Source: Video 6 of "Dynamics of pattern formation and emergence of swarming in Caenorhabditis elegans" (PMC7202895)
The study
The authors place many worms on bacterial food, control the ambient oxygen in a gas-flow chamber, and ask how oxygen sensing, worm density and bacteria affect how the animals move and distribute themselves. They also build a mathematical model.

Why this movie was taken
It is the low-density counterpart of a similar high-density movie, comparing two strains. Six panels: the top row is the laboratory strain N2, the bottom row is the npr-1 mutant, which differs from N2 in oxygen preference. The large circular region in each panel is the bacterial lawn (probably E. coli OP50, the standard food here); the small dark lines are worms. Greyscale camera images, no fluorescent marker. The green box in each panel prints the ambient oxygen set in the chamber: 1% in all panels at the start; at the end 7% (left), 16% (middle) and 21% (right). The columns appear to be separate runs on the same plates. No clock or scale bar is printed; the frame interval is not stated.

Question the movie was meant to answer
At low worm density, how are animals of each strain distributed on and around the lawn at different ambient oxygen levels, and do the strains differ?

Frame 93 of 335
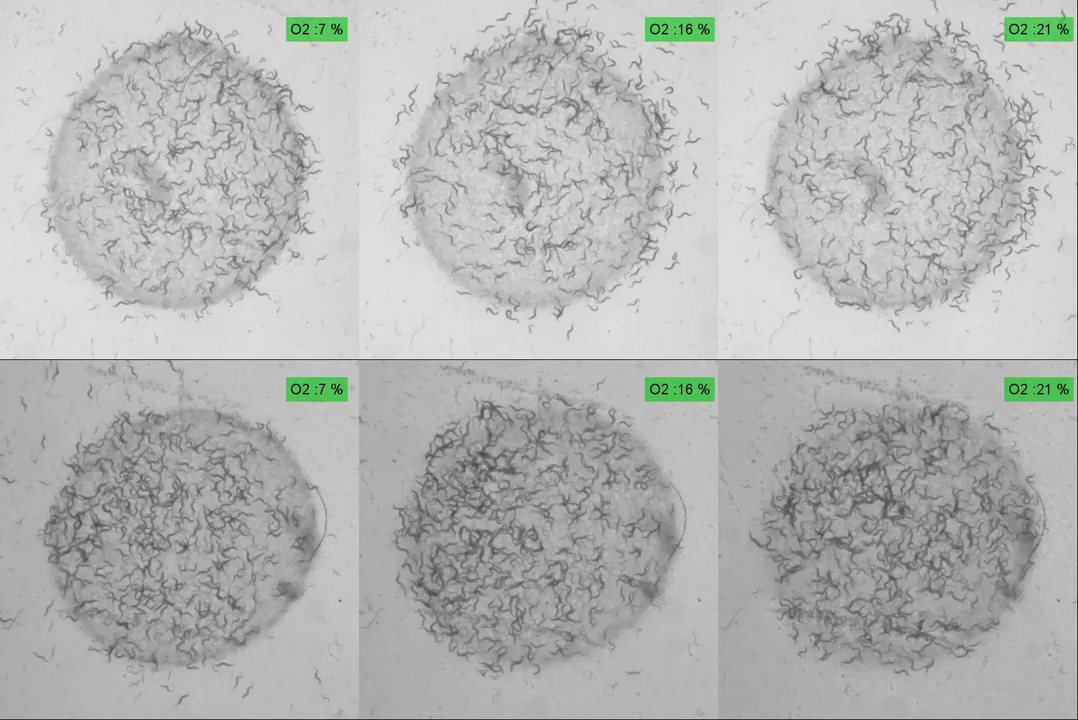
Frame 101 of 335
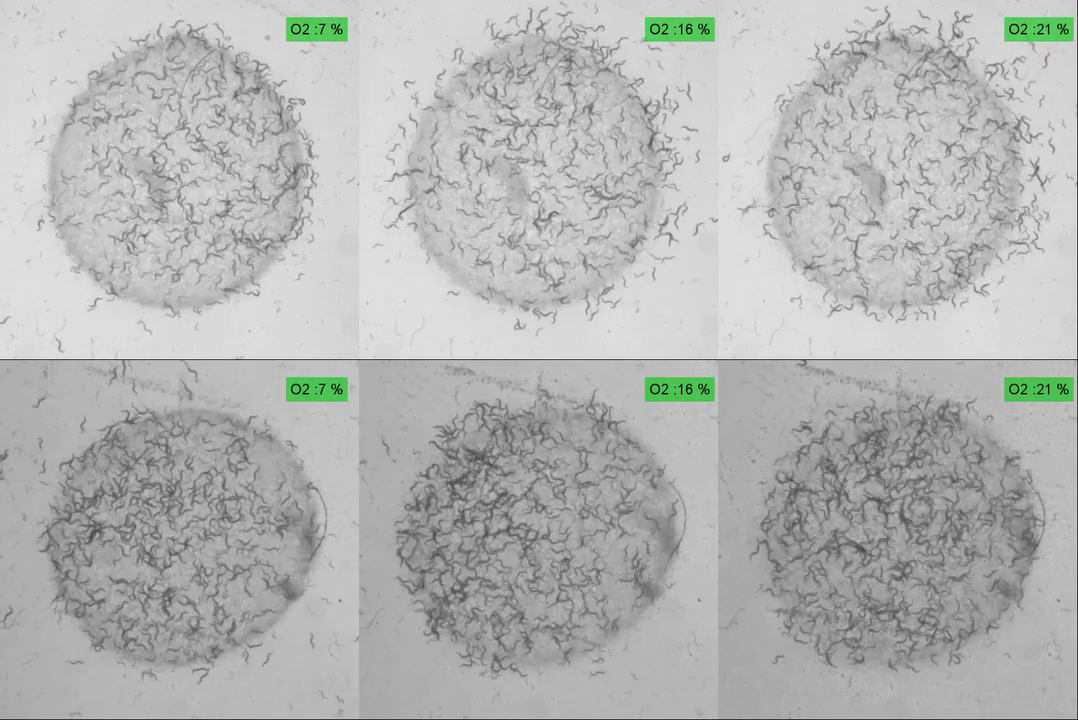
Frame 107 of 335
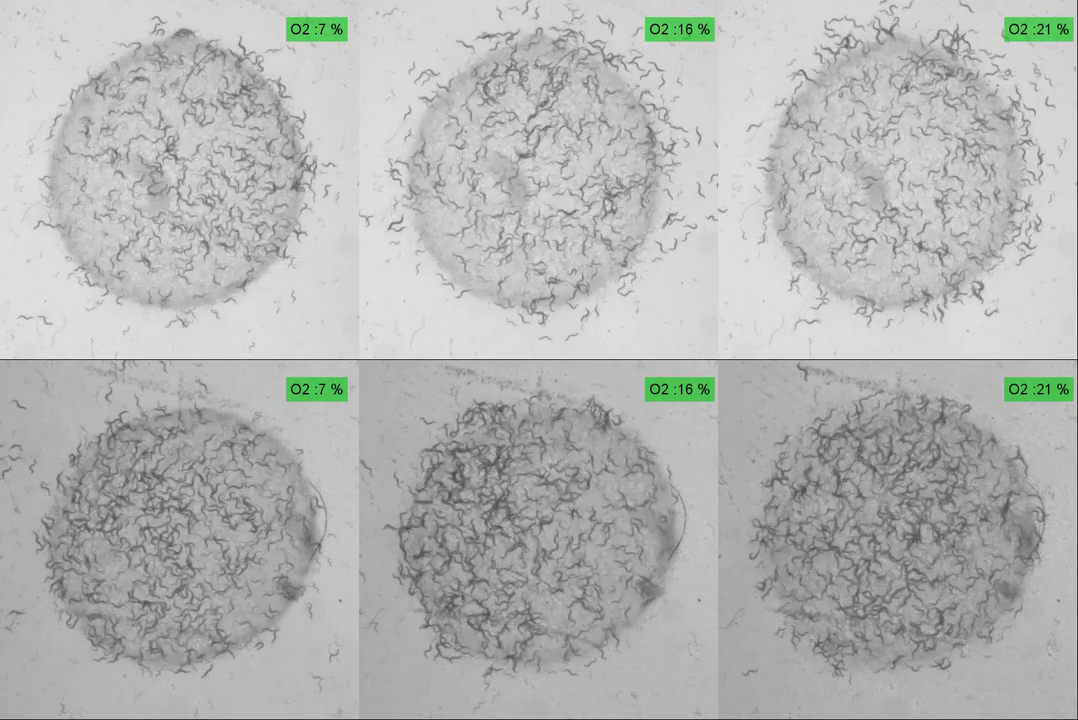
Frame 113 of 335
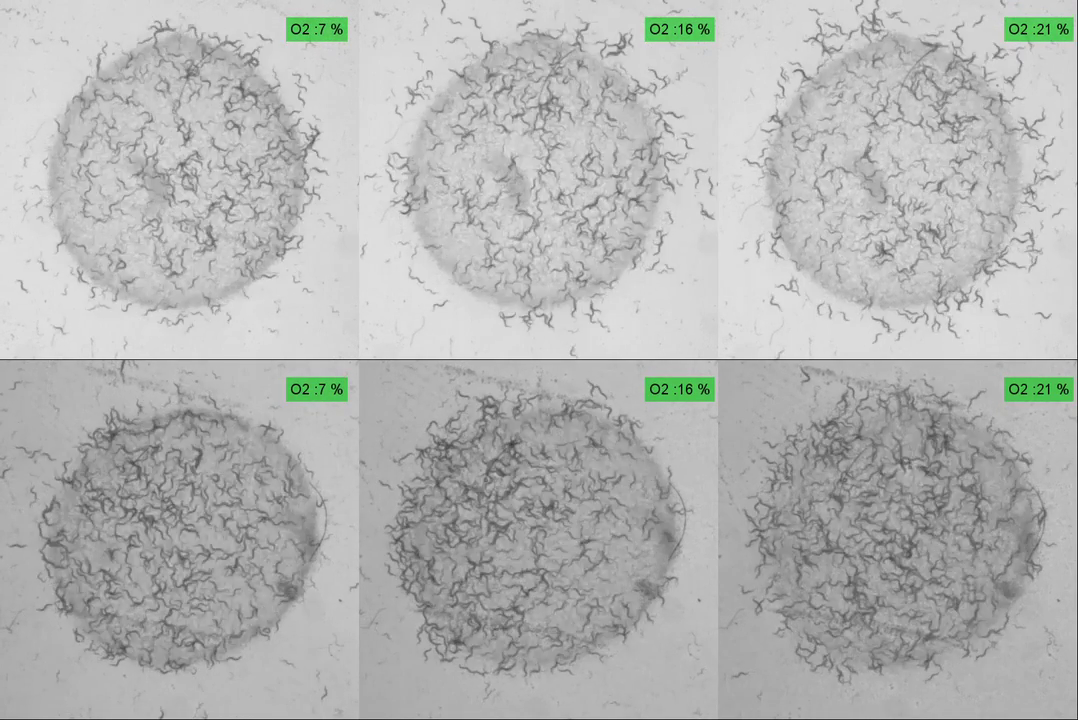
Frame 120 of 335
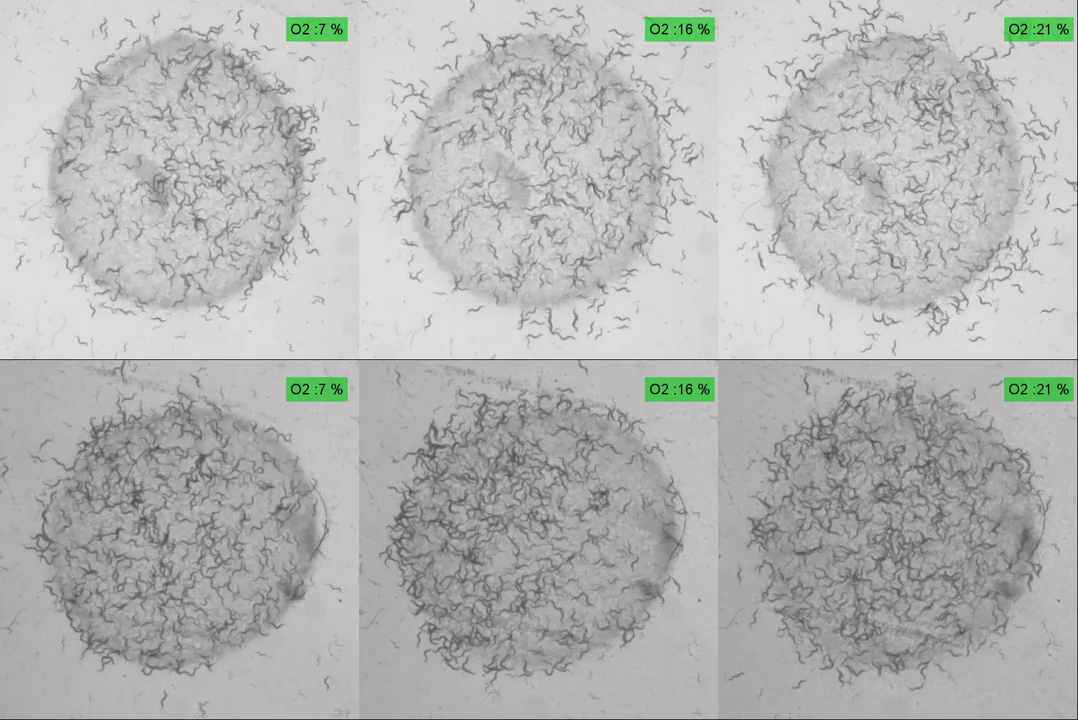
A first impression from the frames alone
Worms keep roaming long after the gas changes, then both strains stop, earlier in richer gas and earlier in npr-1. The printed setting changes at frame 86, but positions are still renewed between views through about frame 113. Positions start to persist around 115-131, first in npr-1 at 16 and 21% and last in N2 at 7% (earlier notes put half-persistence at about 118-124 and 137). A sensory response to ambient oxygen should be faster than a lag shared by all panels suggests, although the frame interval is not given. Inference: the worms report when oxygen at the lawn surface leaves the hypoxic range, delayed by gas exchange and respiration. The earlier stop in npr-1 is unexplained: fuller npr-1 lawns should consume more oxygen and recover later. A different low-oxygen threshold, or a difference between plates, could explain it.

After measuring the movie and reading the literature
Worms stop late, probably because oxygen rises slowly
After the printed oxygen setting is raised, worms keep roaming for about 28-48 frames and then stop, sooner in 16% and 21% than in 7% oxygen and sooner in npr-1 than in N2 in 4 of 6 matched pairs (none at 21%), which a slow rise of chamber oxygen and the already published speed curves would mostly explain.

Worms on food roam fast in very low oxygen and settle when oxygen returns. Here the printed oxygen rises at frame 86, yet the animals go on roaming and then settle over about a dozen frames. I measured how well the worm pattern matches itself five frames later. No panel of this movie slows before about frame 114. Half-stop on the lawn comes at 140.5, 131.5 and 124.5 for N2 at 7, 16 and 21%, and at 133.5, 125.5 and 125.5 for npr-1. The crowded counterpart, Video 5, repeats the pattern. The delay is present in 12 of 12 panels. npr-1 stops first in 4 of 6 matched pairs: by 6-7 frames at 7% and 16%, and not at all at 21%. With one plate per strain, a plate difference cannot be excluded.

The first reader called the npr-1 lead unexplained. The source paper offers a reason: in its Fig 2b npr-1 is already slow at 3% oxygen while N2 still moves fast. If oxygen climbs gradually, npr-1 should stop first and richer gas should stop both sooner. I tested this with a filling curve. Thresholds from Fig 2b beat swapped thresholds in both movies, but beat a single shared threshold only in Video 6. Fitted on N2 alone, the curve predicts the npr-1 lead well at 16%, too large at 7%, and wrongly predicts one at 21%. Renewed npr-1 speed above 15% may hide it there, but that is untested. The threshold account is therefore likely, not shown.

The gradual climb is also inferred. Gas enters a plexiglass box at 50 sccm. Video 7 has a clock, and N2 motion is half gone about one minute after the label rises. Video 9 responds after each of four label changes. Worm steps suggest roughly one second per frame in Video 6. Respiration by worms is unlikely to dominate, since the crowded Video 5 stops within -1 to +4 frames of Video 6. The lawn centre tends to stop slightly after the ring, so local oxygen use may add a little, and a constant bacterial offset is not excluded. No oxygen trace exists for this movie.

A 3-12% rise in motion before the stop is weak (7 of 12 panels after detrending), and a similar rise on return from near-anoxia is already published.

I conclude that the timing mostly reports the apparatus acting on a published speed curve. Deciding it needs an oxygen sensor at the lawn surface and both strains on one plate.

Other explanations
1. Lawn and worm respiration sets the delay (the first reader's partial idea): about 15% as main cause. For: a bacterial suspension stays near zero oxygen whatever the ambient; the lawn centre half-stops with or after the ring in 10 of 12 panels, by 0-6 frames, and 1 frame before it in 1 or 2 at most (N2 7% of Video 6). Against: the crowded Video 5 (dark fraction 0.30-0.33 versus 0.18-0.22) stops -1 to +4 frames from Video 6 for the same strain and gas. Bacterial respiration is shared, so a constant offset is not excluded.
2. Slow neural or metabolic recovery: about 10% as main cause. For: the weak motion rise before stopping; PMC9249223 reports that worms returned from near-anoxia to 7% do not slow at once and often speed up. Against: a fixed recovery time would not give the 16-frame (Video 6) and 20-frame (Video 5) spread across gases in N2.
3. Plate differences cause the npr-1 lead: about 30%. For: one plate per strain and density, no lead at 21%, and a shared threshold fits Video 5 as well. Against: the same lead at 7% and 16% recurs in a second movie, in the direction Fig 2b predicts.
4. Label placed at the wrong frame in editing: possible for the absolute lag (about 10%), cannot explain the order.
5. Encoding artefact: rejected.

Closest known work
PMC7202895 (source, opened): same strains, chamber and speed-oxygen curves; does not time the stop in the parts read.
PMC9249223 (opened, passages), nearest other paper: feeding worms stay fast for as long as oxygen is about 1%; worms at about 0.2% move more slowly than at 1% and on return to 7% do not slow at once, often speeding up first. Same: roaming in hypoxia and delayed slowing. Differs: small assays in a microfluidic arena. It reports no significant difference between N2 and npr-1 in the response to 1%, which does not test, and gives no support to, a different stopping level.
PMC6224195 (keyword search, no match). PMC13032140 (title and abstract only): sex differences in acute hypoxic locomotion.
Left as new: only the delay and order of stopping in crowds, which mostly follow from the apparatus and Fig 2b.

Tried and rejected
Lag-1 differences: dominated by a jump every fifth frame, replaced by lag-5 correlation, and by lag-1 without those frames, which also shows the late fall. Exponential filling with dead time: rms 2.2 and 3.0 with Fig 2b thresholds; free thresholds drove tau to its bound. The first sigmoidal fit used whole-panel times (rms 1.5 and 2.6); lawn-only times and null models weakened it. Density as cause of the delay: no consistent effect. First label searches in Videos 7 and 9 used a wrong or noisy box, redone in checks. Frame interval from worm steps is order of magnitude only (links capped at 12 px).

